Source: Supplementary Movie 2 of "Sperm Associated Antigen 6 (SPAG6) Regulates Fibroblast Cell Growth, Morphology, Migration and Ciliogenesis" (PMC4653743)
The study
SPAG6 is known as a protein of the central apparatus of motile cilia and flagella, and it associates with microtubules. The authors isolate mouse embryonic fibroblasts (MEFs) from Spag6-deficient embryos and wild-type littermates and compare the two in culture, to ask whether SPAG6 has other roles in the cell.

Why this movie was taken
It is the Spag6-deficient (label "KO") half of a scratch-wound assay; a separate movie shows wild-type MEFs. Cells were grown to a monolayer in chamber slides, a straight line was scratched with a pipette tip, debris was washed off once with PBS, and normal culture medium was put back. Filming was on a Zeiss AxioObserver with temperature, humidity and CO2 control. The image is greyscale transmitted light, with no fluorescent marker. Single panel: the cell-free scratch runs horizontally between an upper and a lower sheet of cells. The printed clock (h:min:s) runs from 00:00:00 to 13:39:37, about 10 min per frame over 83 frames. Printed scale bar 20 µm. The text does not say whether these cells are immortalized or early passage.

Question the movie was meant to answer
How do Spag6-deficient MEFs at the two edges of a scratch behave over time, and what happens to the width of the gap?

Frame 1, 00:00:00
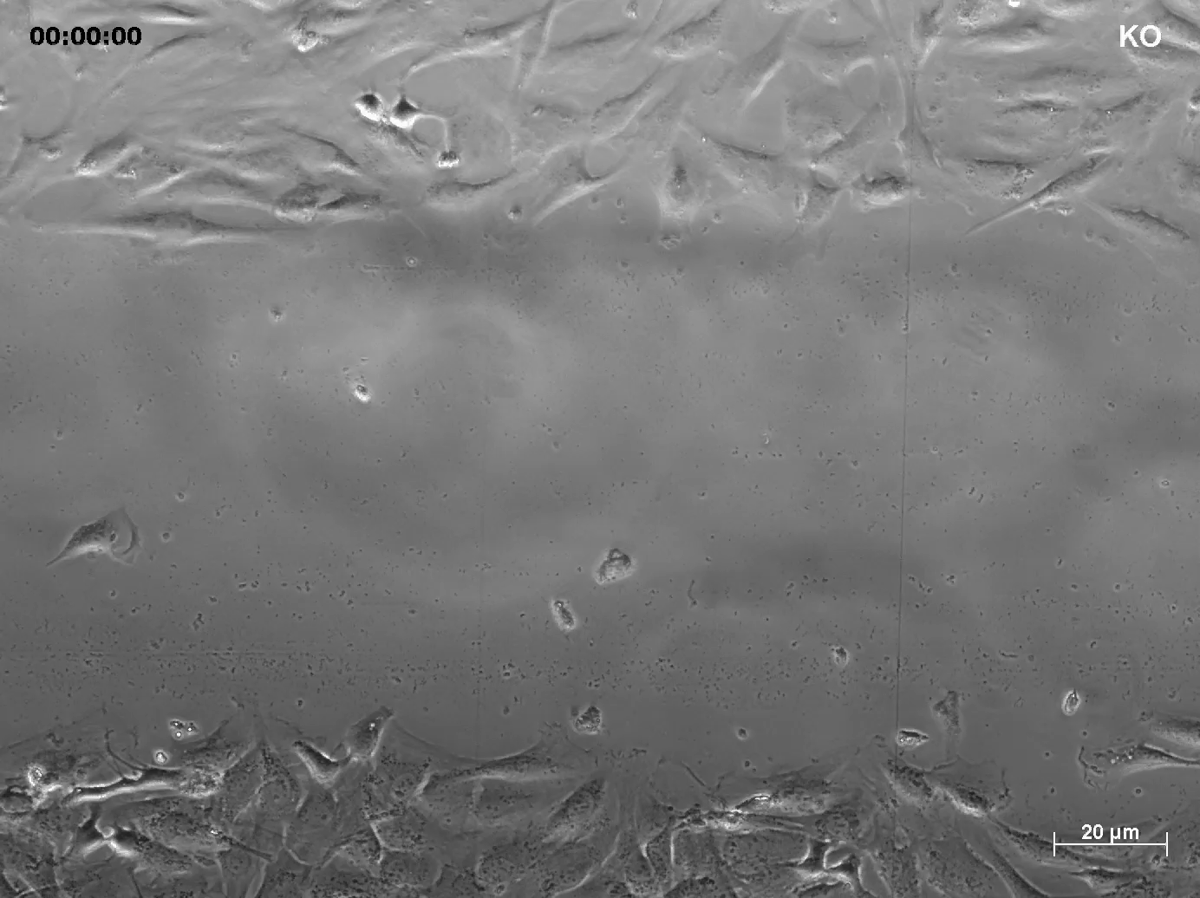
Mouse embryonic fibroblasts are mesenchymal cells that crawl singly or in loose streams rather than as a tightly joined epithelial sheet. In a monolayer, contact with neighbours restrains protrusion. A scratch removes that contact on one side, and in fibroblasts generally the freed edge cells respond by extending actin-driven lamellipodia, forming new integrin adhesions and pulling up their rears with myosin. Microtubules help keep that polarity pointed into the gap, by delivering membrane and signals forward and by promoting adhesion turnover. SPAG6 associates with microtubules, so the experiment asks whether cells lacking it can still polarize and advance, though a slow closure alone would not say which step failed.

Here the wound is fresh and fully open, about 90 µm wide by the printed bar. Many upper-edge cells are spindle-shaped and lie along the margin, not yet facing the gap, whereas lower-edge cells are more crowded and irregular, with a few thin processes reaching past the margin; these may be early protrusions or fibres left stretched by the tip. One isolated cell in the gap, probably left by the scratch, is attached and has a broad, thin lamella, so these knockout cells can spread. The small compact bodies nearby are probably damaged cells or remnants.

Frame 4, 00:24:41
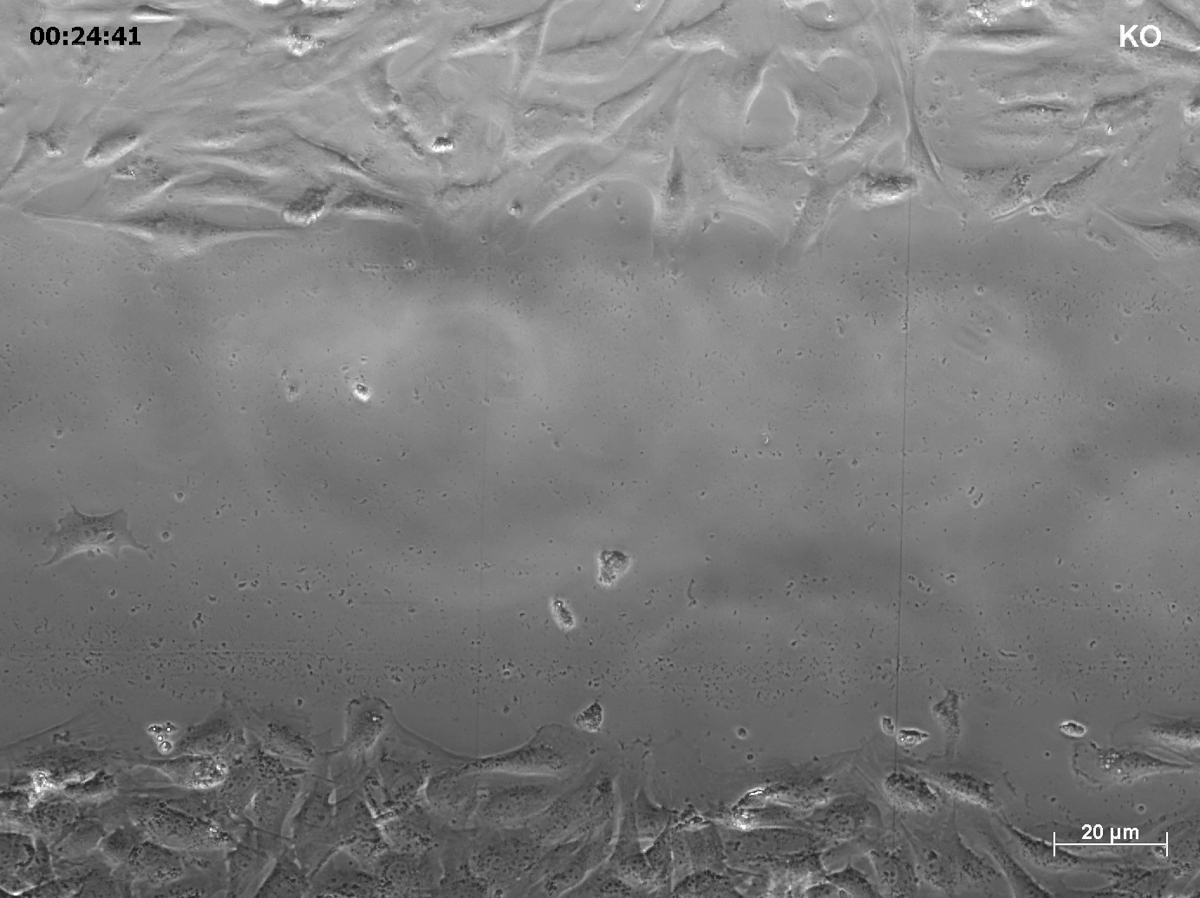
The knockout fibroblasts are mainly recovering from the scratch by re-spreading, with little net advance yet. Near the lower margin, contracted cells with thick, high-contrast ridges flatten within about 20 minutes, and the curled processes there give way to thin lamellae, so some were probably mechanically disturbed edges rather than early protrusions. A similarly contracted group inside the upper sheet also flattens. Rebuilding adhesions and actin-driven spreading probably underlie this.

Directed protrusion is just starting: two upper-edge cells push short processes into the gap, and one lower-edge cell broadens its tip into a rounded lamella. Smooth concave margins between anchored points suggest contractile tension along the edge. The gap remains about 90 µm wide.

The isolated cell swaps its tail and broad lamella for several pointed corners while barely moving, as if competing protrusions had replaced a single front. Weak microtubule-guided polarity could do that, but normal fibroblasts also pause and reorient this way.

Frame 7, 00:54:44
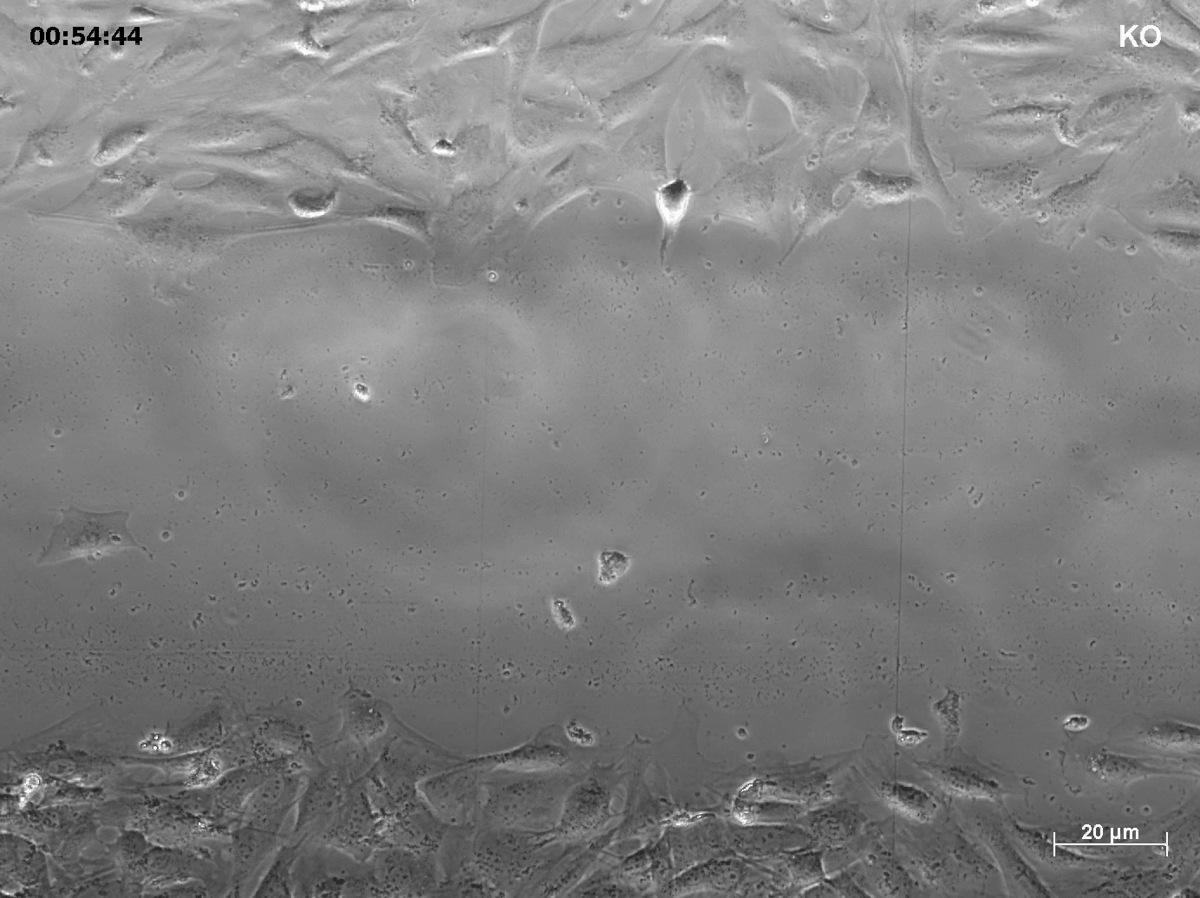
Protrusion into the gap is now under way but uneven, with some knockout edge cells spreading forward while others contract. At the upper margin, one cell sends out a very thin, broad lamella with a squared front, several micrometres beyond where the edge lay 30 minutes ago, and another flat sheet spreads from the margin to its left. Actin polymerization probably drives both, so lacking SPAG6 does not prevent lamellipodia from forming.

The two upper-edge cells credited earlier with starting directed protrusion have not become stable fronts. Both processes taper to points, and one cell draws its body into a compact, highly refractile teardrop, mostly in the last 10 minutes, still tethered by a thin process on the gap side. This could be mitotic rounding or myosin-driven retraction after adhesion loss; no chromosomes or division are visible to decide.

The lower margin has a few faint new lamellae but barely advances. The isolated cell keeps its several corners and stays put, so the gap remains near 90 µm across most of its length.

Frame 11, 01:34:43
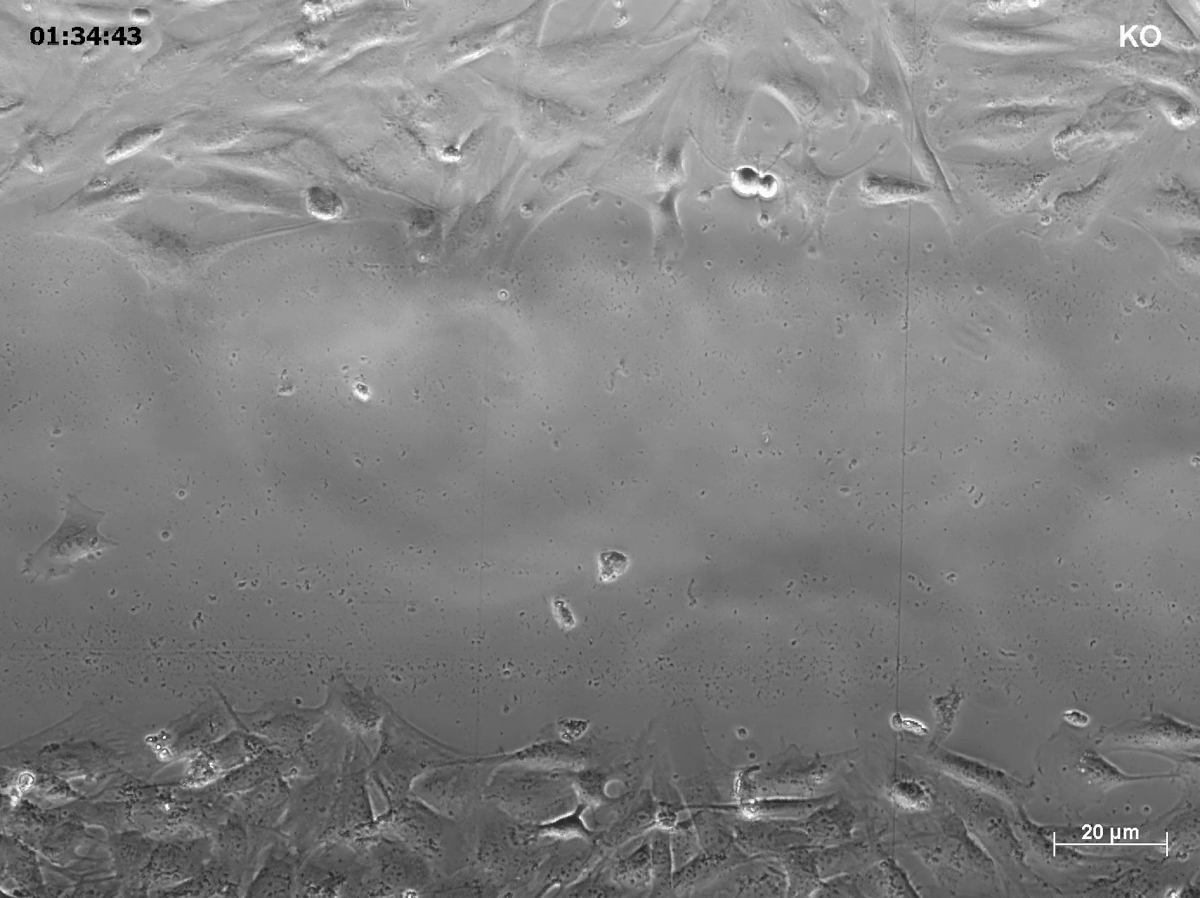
Cell division, not migration, dominates this interval. The teardrop-shaped upper-edge cell rounds completely by about 01:05, is two bodies by 01:15, and its daughters have re-spread by now, which settles the earlier question in favour of mitotic rounding. A lower-sheet cell contracts and splits on a similar schedule. A flat neighbour at the upper margin has begun to draw in by 01:15 and is now two-lobed, probably in cytokinesis. SPAG6 loss therefore does not prevent these cells from dividing, though spindle accuracy is not visible.

The first pair separates along the line of the gap-side tether, and one daughter re-spreads over it into the wound. In other cells, retraction fibres help orient the spindle and guide daughter re-spreading (PMC7614879), which may explain this axis. Rounding pauses crawling, and the squared lamella nearby has largely withdrawn. The isolated cell elongates obliquely with little travel, so the gap barely narrows.

The rounded cell measures only about 6 µm by the printed bar, small for a mitotic fibroblast, so earlier micrometre values may be underestimates.

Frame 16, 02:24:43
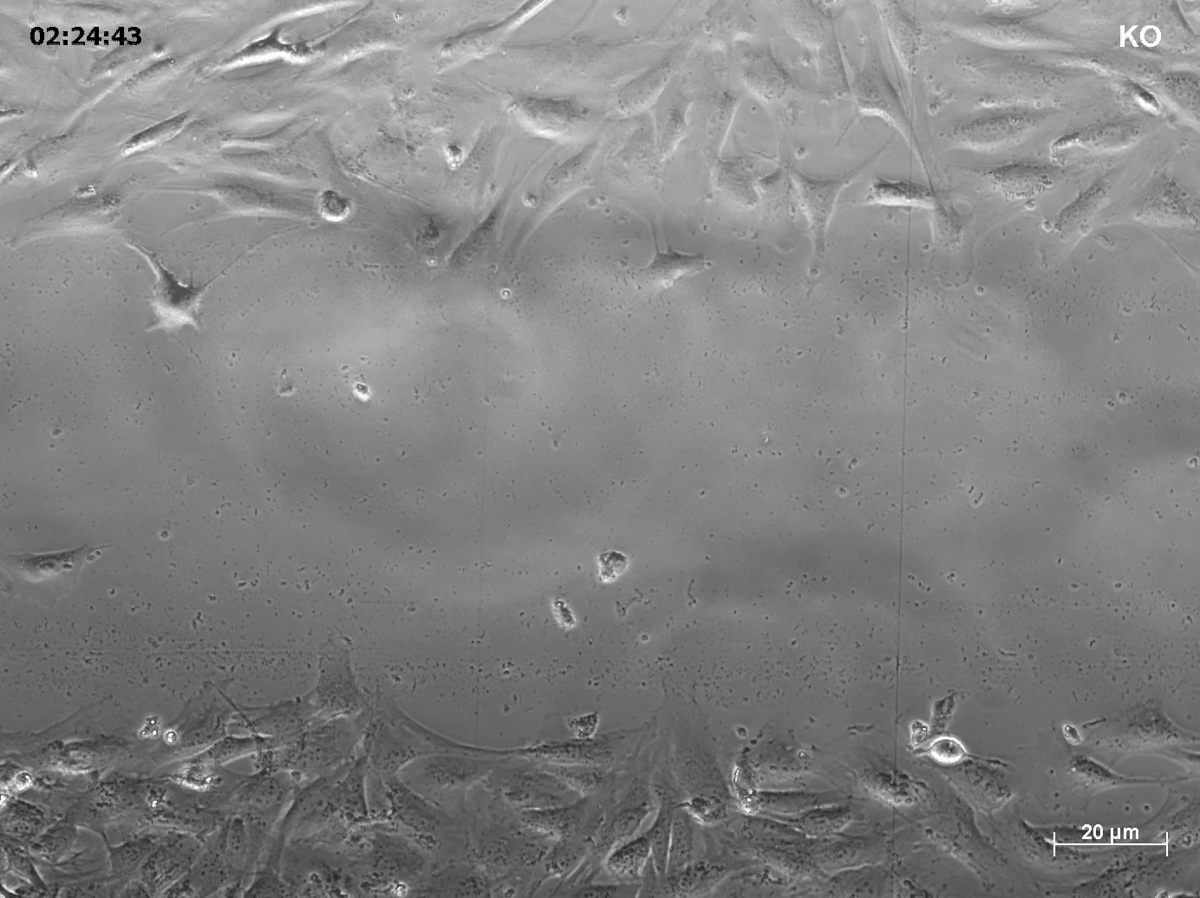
Migration now becomes visible at the upper margin, where two knockout cells carry their bodies into the gap one at a time. One flat cell turns from lying along the edge to facing the wound, pushes out a broad rounded front and moves its body roughly 10 µm by the printed bar, trailing tethers to its old position. Losing SPAG6 therefore does not abolish front-rear polarity or body translocation. In the last 10 minutes that front collapses into short spikes around a thickened body. The first dividing cell also contracted before it rounded, so mitotic entry is possible, but myosin contraction after adhesion loss would look the same.

The second migrant is the gap-side daughter of the first division. Within about an hour of separating, it carries its body into the gap on a thin tail, then flattens sideways, so division can supply a migrating cell as well as pause one.

The two-lobed upper cell has re-spread as a pair, supporting cytokinesis. An elongated lower-edge cell becomes refractile and then nearly round, still tethered at both ends, probably entering mitosis.

Two lower-edge lamellae extend modestly. The isolated cell narrows and creeps along the gap rather than across it, so closure remains local.

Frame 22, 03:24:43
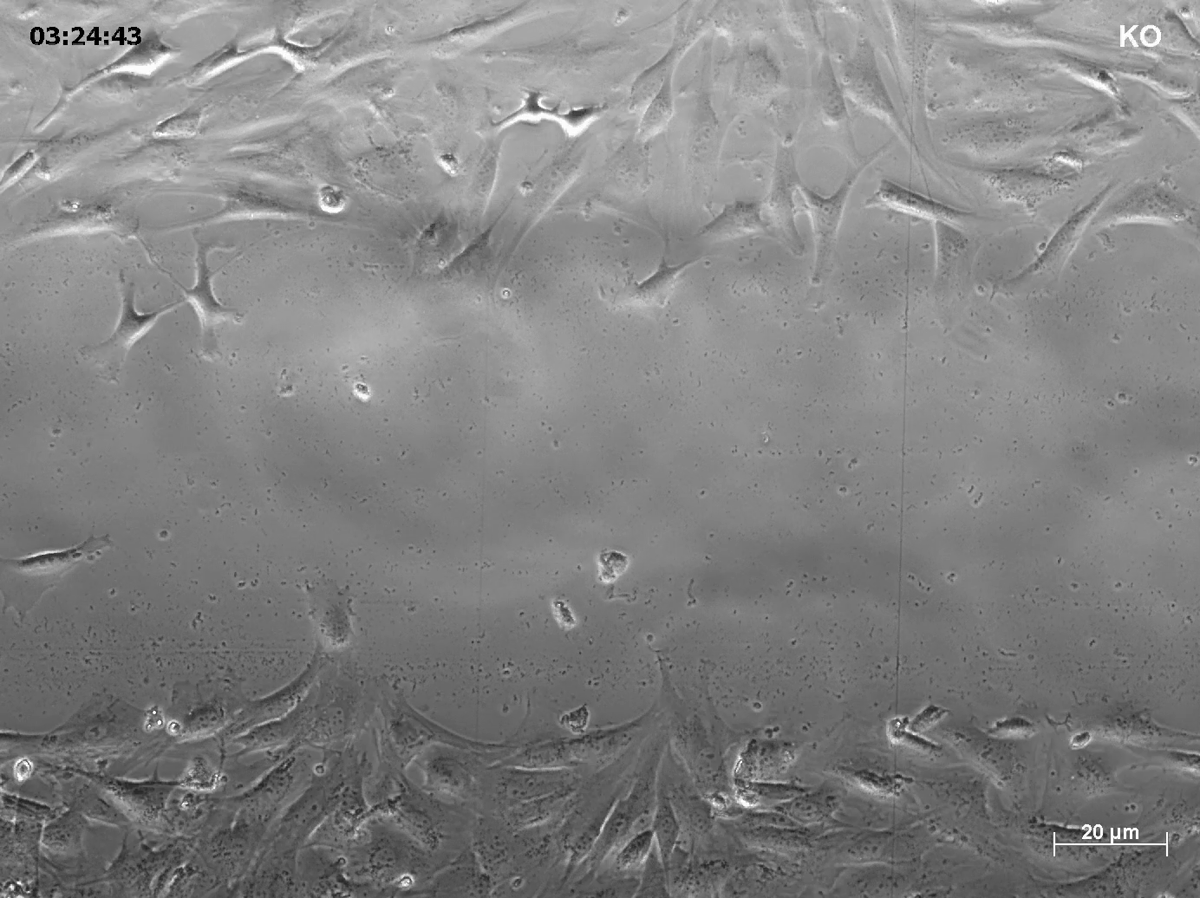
The collapsed front of the upper-edge leader was mitotic entry rather than failed migration. The cell is round by 02:34, is two bodies by 02:54, and its daughters re-spread within about 10 minutes. Both stay in the wound as multipolar cells, still joined by a thin strand, with processes pointing both ways. They probably have not yet chosen a front. The round lower-edge cell also divides, being paired at 02:34 and re-spreading soon after, while a contracted upper-sheet cell becomes two-lobed, possibly in cytokinesis.

The lower margin now produces its first clear leader. One knockout cell carries its body roughly 10 µm into the gap behind a broad lamella, on a narrowing tail, so polarized translocation occurs on both sides. Farther along, elongated cells converge behind a second protruding point, suggesting a loose stream.

The isolated cell spreads a thin lamella toward the lower sheet but stays nearly in place. Most of the gap remains open.

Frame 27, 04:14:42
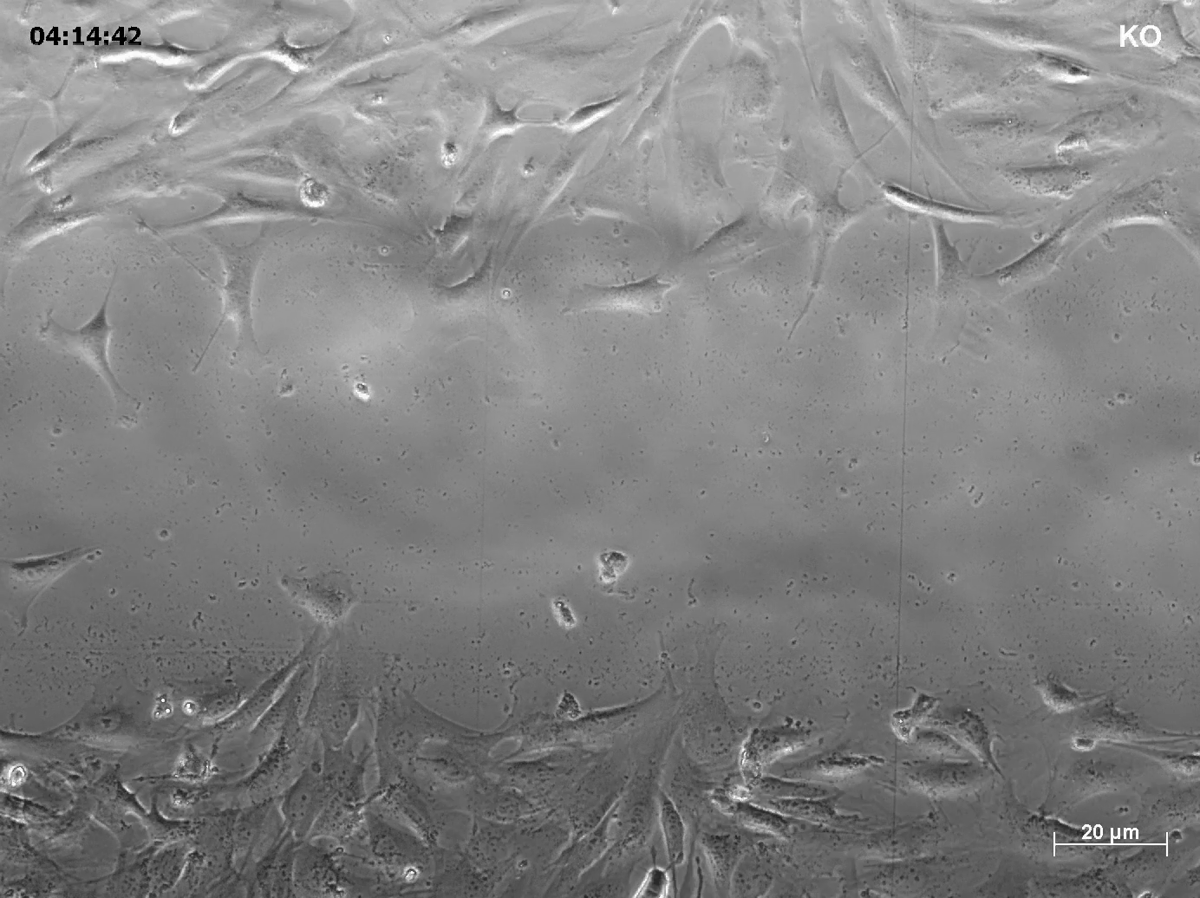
The daughters of the divided upper-edge leader have now polarized. They lose their visible connecting strand by about 03:45, consistent with late abscission, and both elongate across the wound. They then diverge: one leaves the margin as a three-pointed cell, while its sister keeps a broad end at the sheet and sends tapering processes into the gap. Division has thus left two migrating cells at this site, though their paths are not yet steady.

The lower leader advances only about 5 µm, then spreads sideways and turns its front along the wound. Elongated cells gather behind its tail, strengthening the case for a loose stream, perhaps through contact guidance or transient adhesions. At the second protruding point, a thin lamella broadens.

A lower-sheet cell rounds by 03:35, is two bodies by 03:45 and flattens over the next half hour, remaining contracted at first. The two-lobed upper-sheet cell becomes two bodies joined by thin bridges, supporting cytokinesis. The isolated cell narrows its lamella without crossing, and most of the gap stays open.

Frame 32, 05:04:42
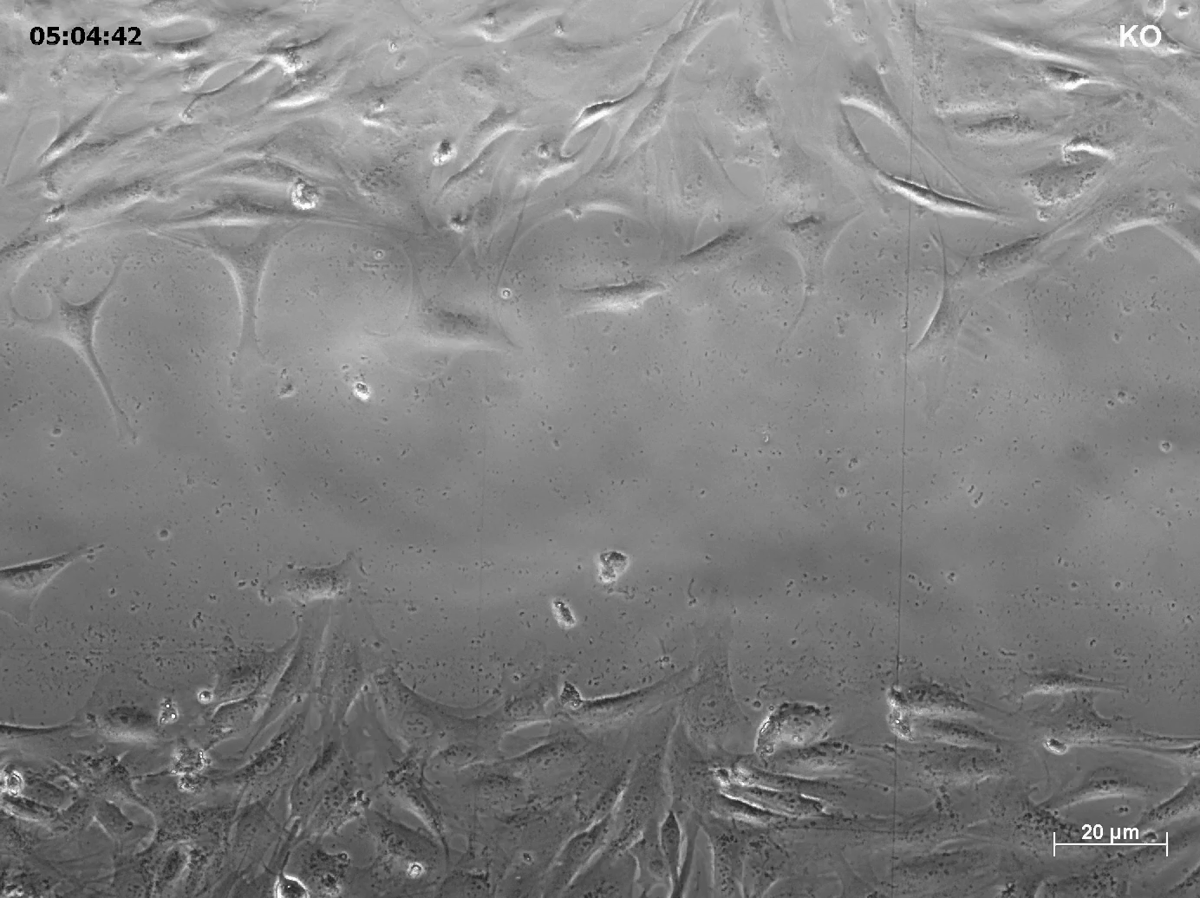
Upper-edge knockout cells are still entering the wound one by one, but persistence now limits them more than protrusion. One cell spreads a faint lamella, then pulls its body off the margin between about 04:34 and 04:54, moving roughly 8 µm by the printed bar. It ends lying along the wound, so its axis has already turned away from closure. This lamella-first sequence fits actin-driven spreading followed by myosin contraction and rear release. Farther along, another cell shifts its body forward on a thin tail.

The divided leader's daughters make little progress. The three-pointed daughter lengthens its gap-facing process while its body stays behind, and its sister remains anchored to the sheet by broad arms.

The lower leader spreads sideways again while its followers fan thin lamellae into the space behind it. At the second point, one lamella lengthens as the neighbouring pointed process withdraws. In the upper sheet, the bridged pair separates, consistent with late abscission. The isolated cell stays put, and most of the gap remains open.

